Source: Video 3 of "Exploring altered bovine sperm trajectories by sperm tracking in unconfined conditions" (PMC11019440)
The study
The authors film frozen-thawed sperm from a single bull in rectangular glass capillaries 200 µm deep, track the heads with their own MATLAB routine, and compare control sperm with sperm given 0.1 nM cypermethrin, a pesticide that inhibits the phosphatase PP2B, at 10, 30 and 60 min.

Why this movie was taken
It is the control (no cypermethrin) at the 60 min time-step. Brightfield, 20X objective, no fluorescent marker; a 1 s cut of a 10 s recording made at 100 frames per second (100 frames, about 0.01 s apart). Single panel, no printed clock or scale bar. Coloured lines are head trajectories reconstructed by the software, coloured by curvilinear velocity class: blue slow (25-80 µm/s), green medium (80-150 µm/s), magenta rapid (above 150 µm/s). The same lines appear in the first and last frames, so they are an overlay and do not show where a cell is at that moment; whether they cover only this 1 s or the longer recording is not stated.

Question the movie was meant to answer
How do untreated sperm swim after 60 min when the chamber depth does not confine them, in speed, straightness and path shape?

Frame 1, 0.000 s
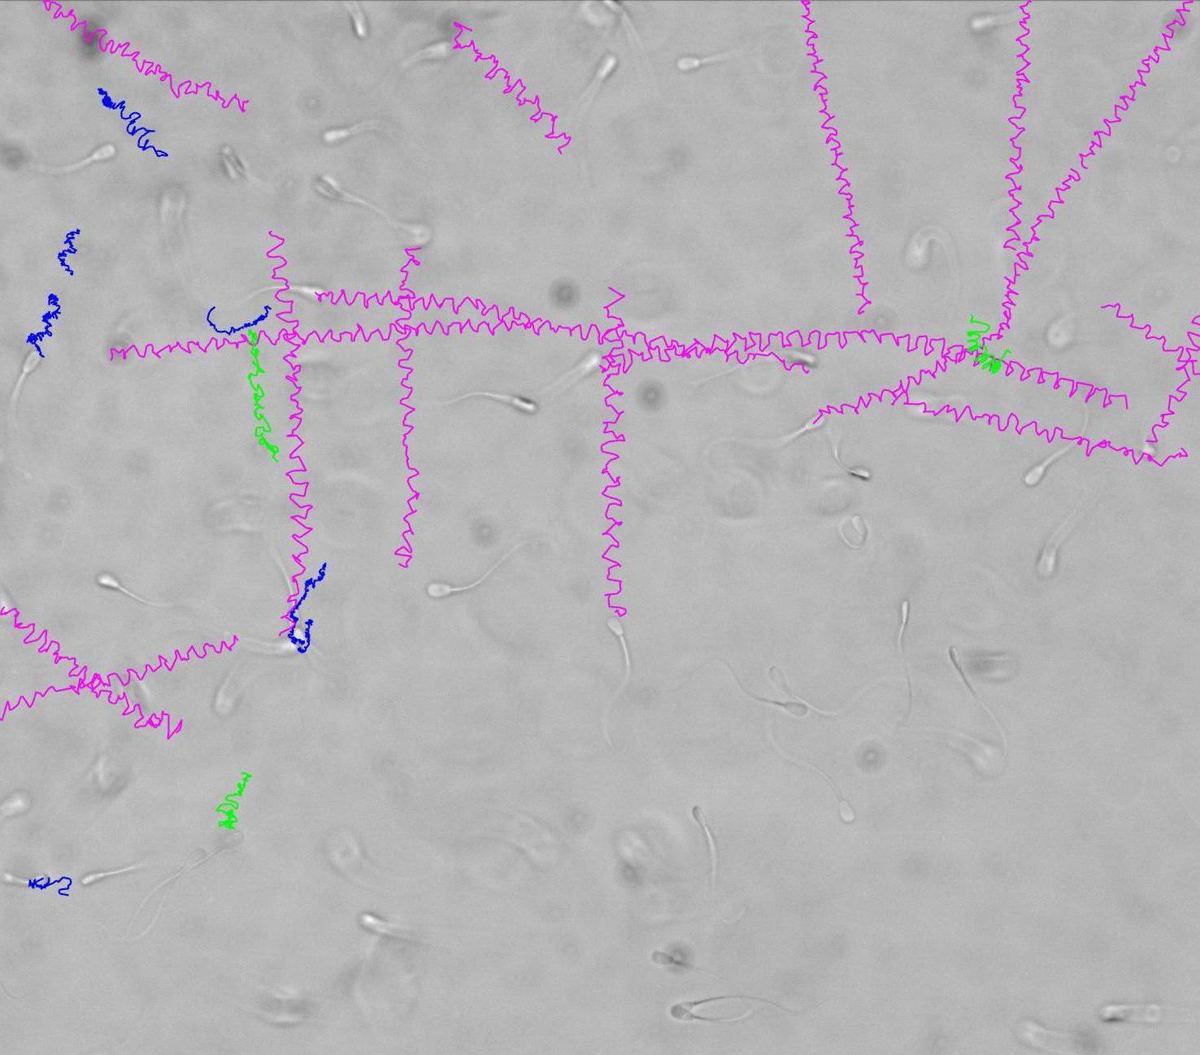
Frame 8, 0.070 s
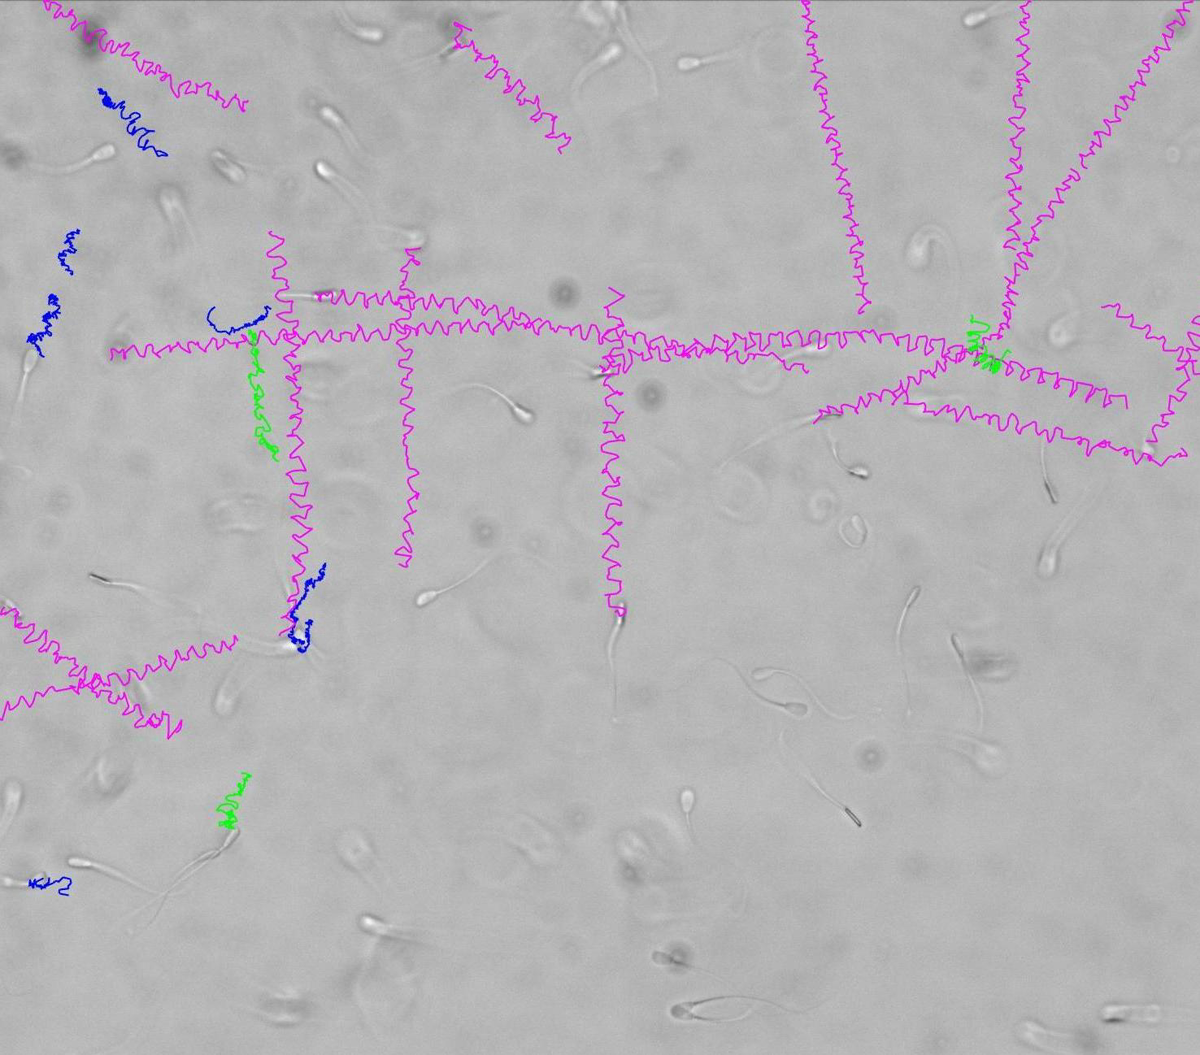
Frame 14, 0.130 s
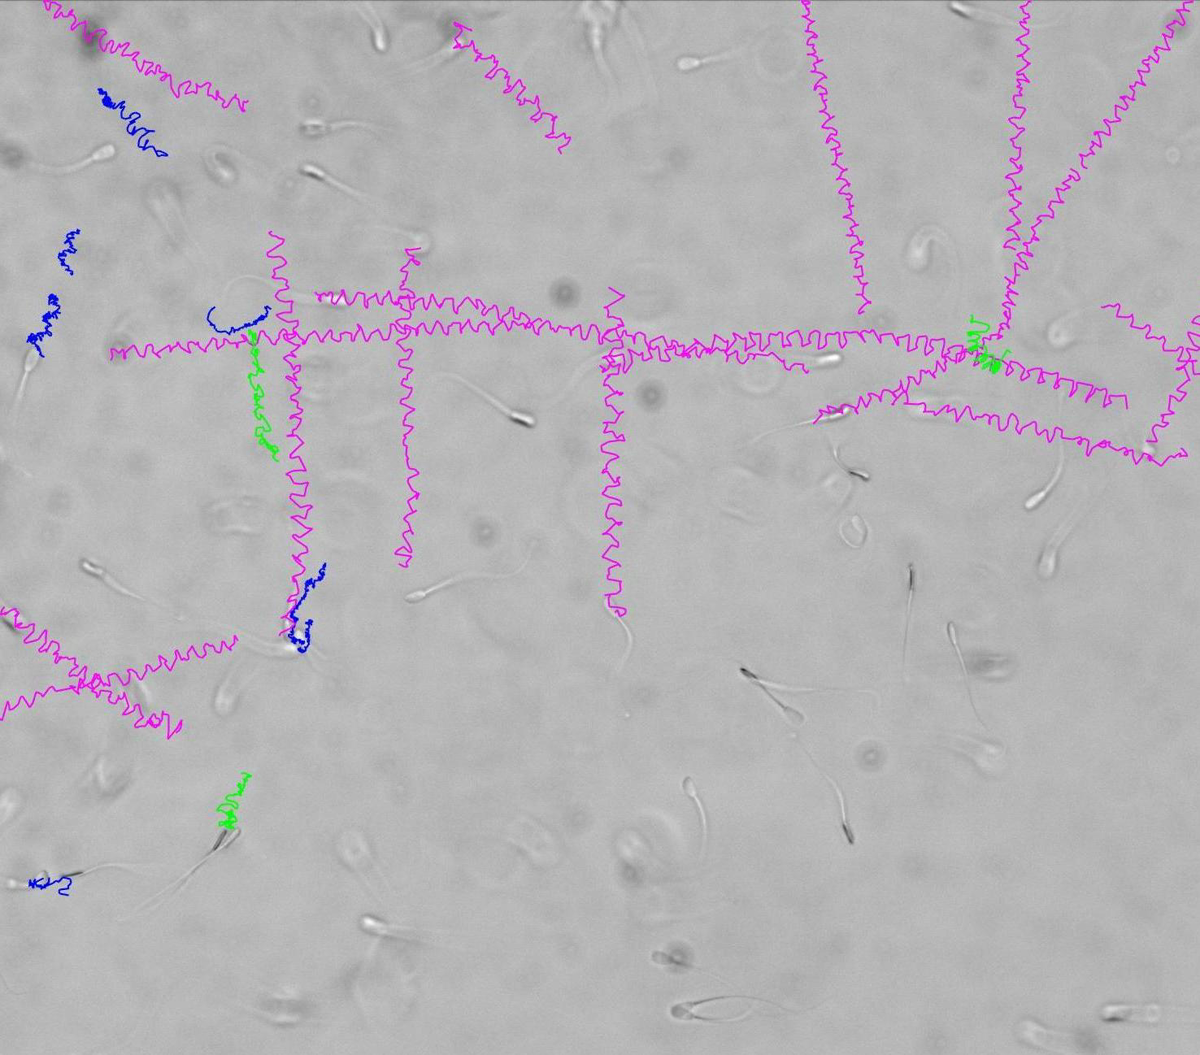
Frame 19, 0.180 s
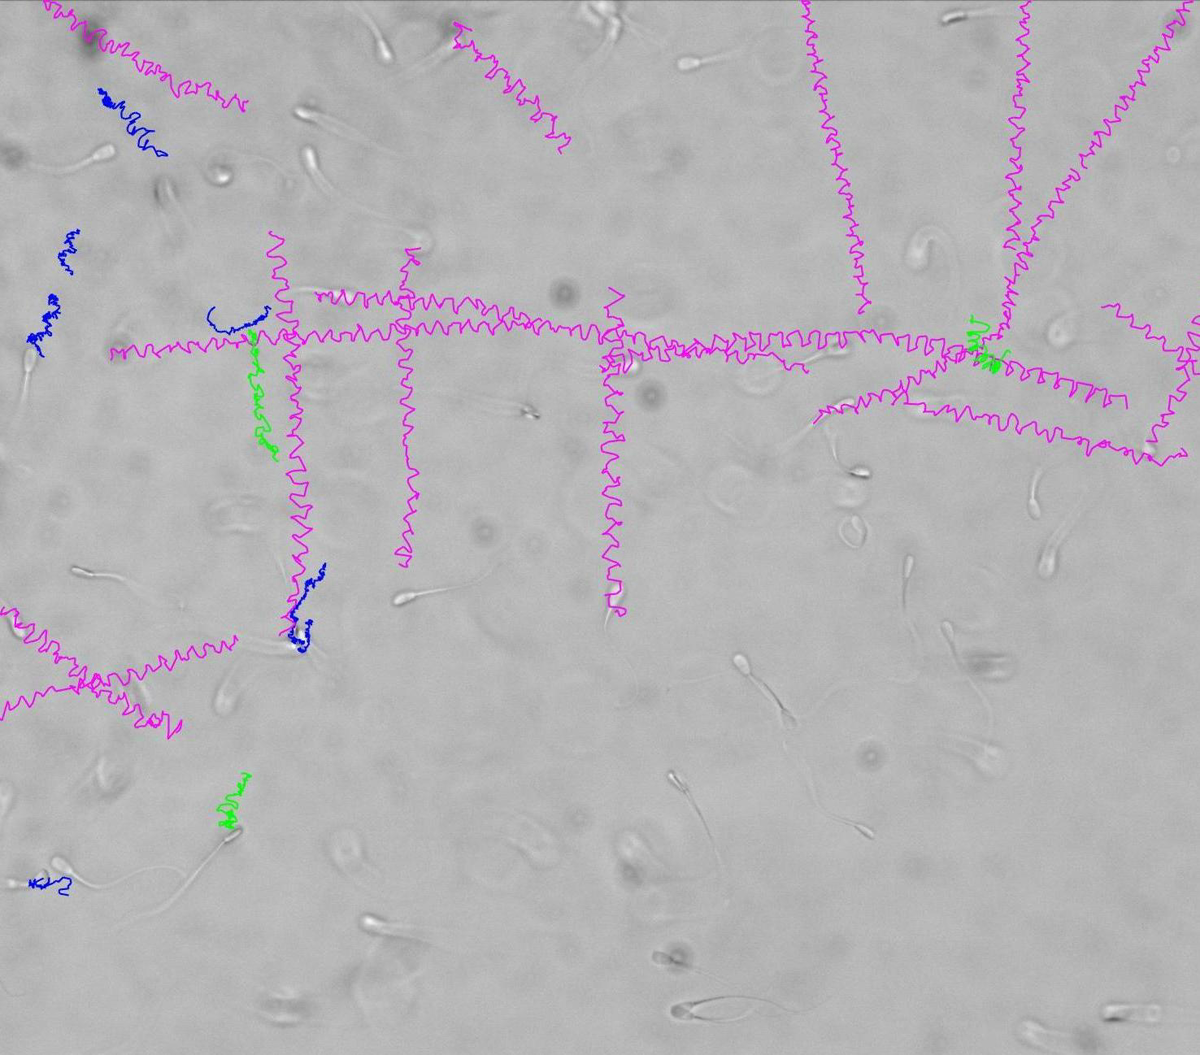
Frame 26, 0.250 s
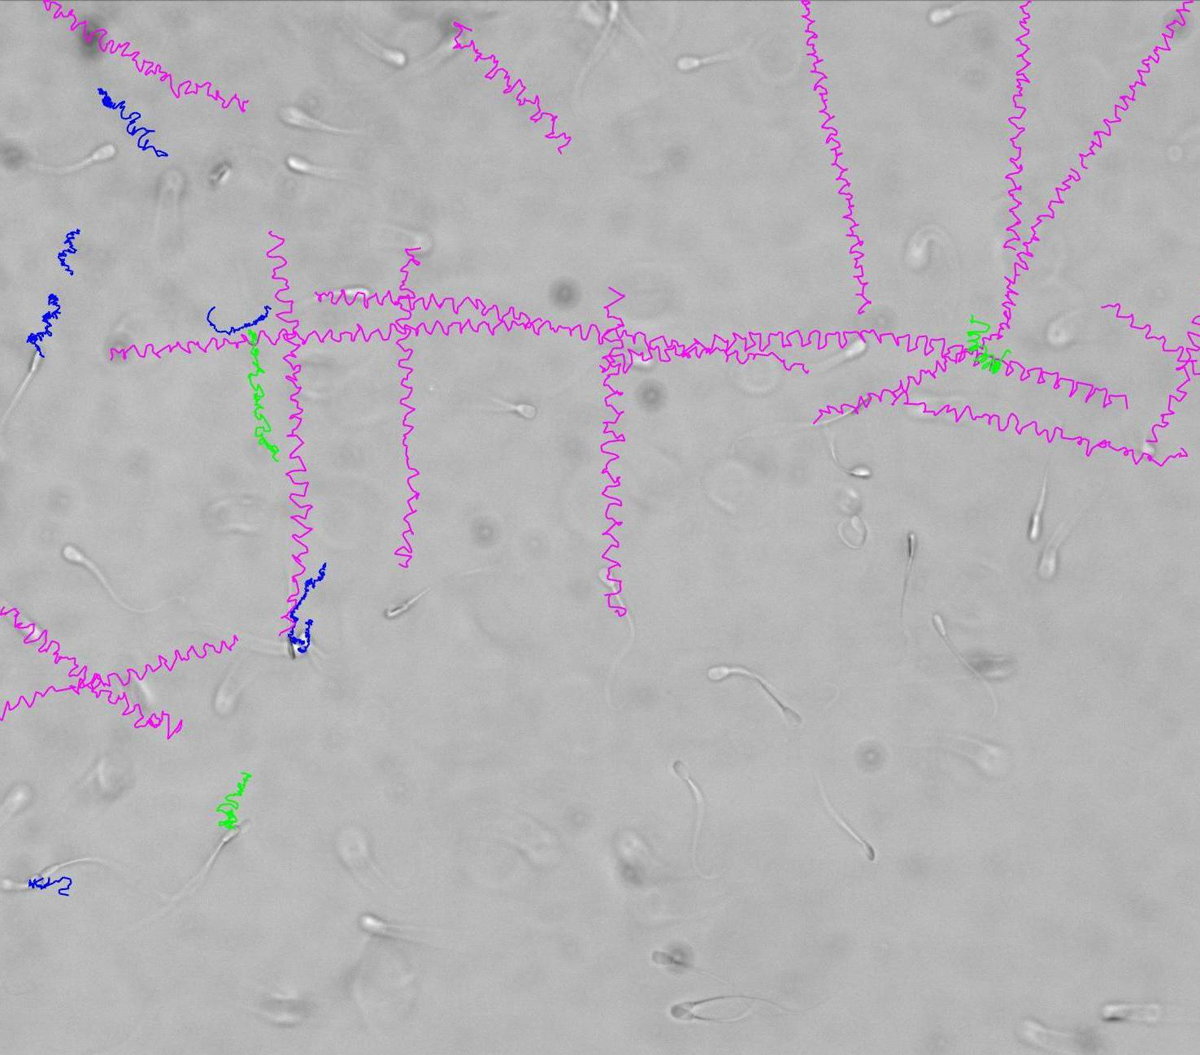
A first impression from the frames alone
A sperm comes into focus while hardly moving sideways, as if swimming along the optical axis. Seen: next to the coil the cell begins as a soft defocused ring (0.02-0.05 s), becomes a soft blob (about 0.28-0.48 s), a compact spot at 0.50 s and a sharp rolling head with its own tail by 0.82-0.83 s, then appears end-on again (0.87-0.95 s). It shifts only a few head lengths sideways, while the coil keeps its appearance, so focus drift is unlikely. Inference: much of its swimming is in depth. In a 200 µm chamber such a cell would give a short, tangled projected path and could be classed slow or medium even with a vigorous beat. The notes describe the tilting but not the gradual gain in focus or what it means for velocity classes.

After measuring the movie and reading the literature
One sperm rises into focus, barely moving sideways
In a deep chamber, one untreated bull sperm (1 cell, 1 movie) sharpens from a blurred ring into a crisp rolling head while drifting only a few head lengths sideways, which is best explained by it swimming steeply towards the focal plane.

Sperm in a deep chamber can swim in any direction, but a single-plane camera records only the sideways part. This report concerns one cell in one movie. Its depth was not measured: there is no z-stack or calibration, so depth is inferred from blur.

What is seen is clear. Beside a coiled immotile sperm, one object can be followed through all 100 frames. It starts as a faint ring, becomes a compact spot around frames 47-51, then a sharp rolling head with its own tail. Hand-centred fits give radii of 15, 10, 8, 6 and 2 px at frames 3, 10, 25, 29 and 49, and a separate fit agrees. The fall is not steady: the ring widens again at frames 15-19. Automatic ring followers failed and did not show the trend. Static discs and the adjacent immotile sperm keep their sharpness and drift is below one pixel, so refocusing is excluded.

Sideways the head shifts about 57 px in 0.97 s, or 2.6 head lengths, against about 150 and 250 px/s for two neighbours. At about 0.45 µm per pixel that is 26 µm/s. With an assumed optical cone, the shrinkage suggests some 15-20 µm of depth in half a second. Net axial approach is the best explanation (0.8); a head swinging in depth on a held tail is the main rival. Arrival at a glass wall is plausible but unseen.

The inference about velocity classes is not supported. No coloured line covers this cell, so no class is shown for it. Hand waypoints give a path speed near 130 µm/s, net 31 µm/s and linearity 23%, close to the medium class at 60 min in Fig. 3. Missing a track is also not special: 15 of 27 moving regions have no overlay, including in-focus sideways swimmers.

The complete sequence was seen in none of the other five files, inspected by eye; four are independent, because Videos 2 and 5 are identical in all 100 frames. Blurred rolling rings occur in Videos 1 and 6, with weak or no change in radius.

All five figures and the supplement were viewed. The paper states that sperm swim in 3D and filters defocused objects, but I found no axial swimmer or depth estimate. Depth from defocus in swimming sperm is established (PMC8319204), as is wall accumulation of bull sperm (PMC4876399). This is an ordinary 3D swimmer, useful as a caution.

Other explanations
1. Head swinging in depth on a held or tethered tail, no net swimming: about 16%. For: ring size oscillates (frames 15-19), the cell stays local, a coil lies beside it. Against: the sharpening lasts 0.5-0.8 s with several roll cycles on top of one trend, and the centre drifts about 57 px. Not tested: no view of the tail end.
2. Two cells, one leaving as another arrives: about 2%. One object in every frame.
3. Focus or stage drift: about 1%. Discs and the adjacent immotile sperm keep their sharpness.
4. Change of head orientation alone: about 1%. It contributes, but an in-focus end-on head is a small bright spot (frames 47-51), not a faint ring about 30 px wide.

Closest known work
Nearest opened: PMC8319204 (passages), depth-from-defocus in multifocal imaging, following freely swimming sperm over 21 µm depth. Same principle (image radius encodes z), but calibrated, with human and sea urchin sperm in dark field. What is left as new here is only one uncalibrated example in a bull sperm movie.
PMC11019440 (source, opened): same movie and a general 3D argument; no axial swimmer described.
PMC4876399 (opened, passages): bull sperm sorted into bulk, wall and corner swimmers by imaging a channel head-on; no defocus record of one cell.
PMC8387022 (opened, passages): rolling and wall-dependent navigation of bovine sperm.
Abstract openings only: PMC10729817, PMC6023239, PMC8249298, PMC4557273 (3D or 4D sperm tracking), PMC4667638 (bulk versus surface swimming, human and bull).

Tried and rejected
Automatic ring following failed: unconstrained fits locked onto small bright centres, and the path-optimised version locked onto the immotile head and coil and gave no shrinking ring for the target. Only hand-centred fits show the trend, so centre choice was not blind. The a check sharpness window includes part of a static head. The 27-region count merges cells that overlap and counts some beating-in-place cells, and overlay contact can be accidental. Pixel size from camera pitch and 20X (0.325 µm) was rejected because heads would be about 7 µm; the published scale bar gives about 10 µm. My earlier idea that such cells are selectively untracked was weakened by a check. Side finding: Video 2 (control, 30 min) and Video 5 (cypermethrin, 30 min) are pixel-identical in 100 of 100 frames (green channel), so one appears to be a wrong upload.

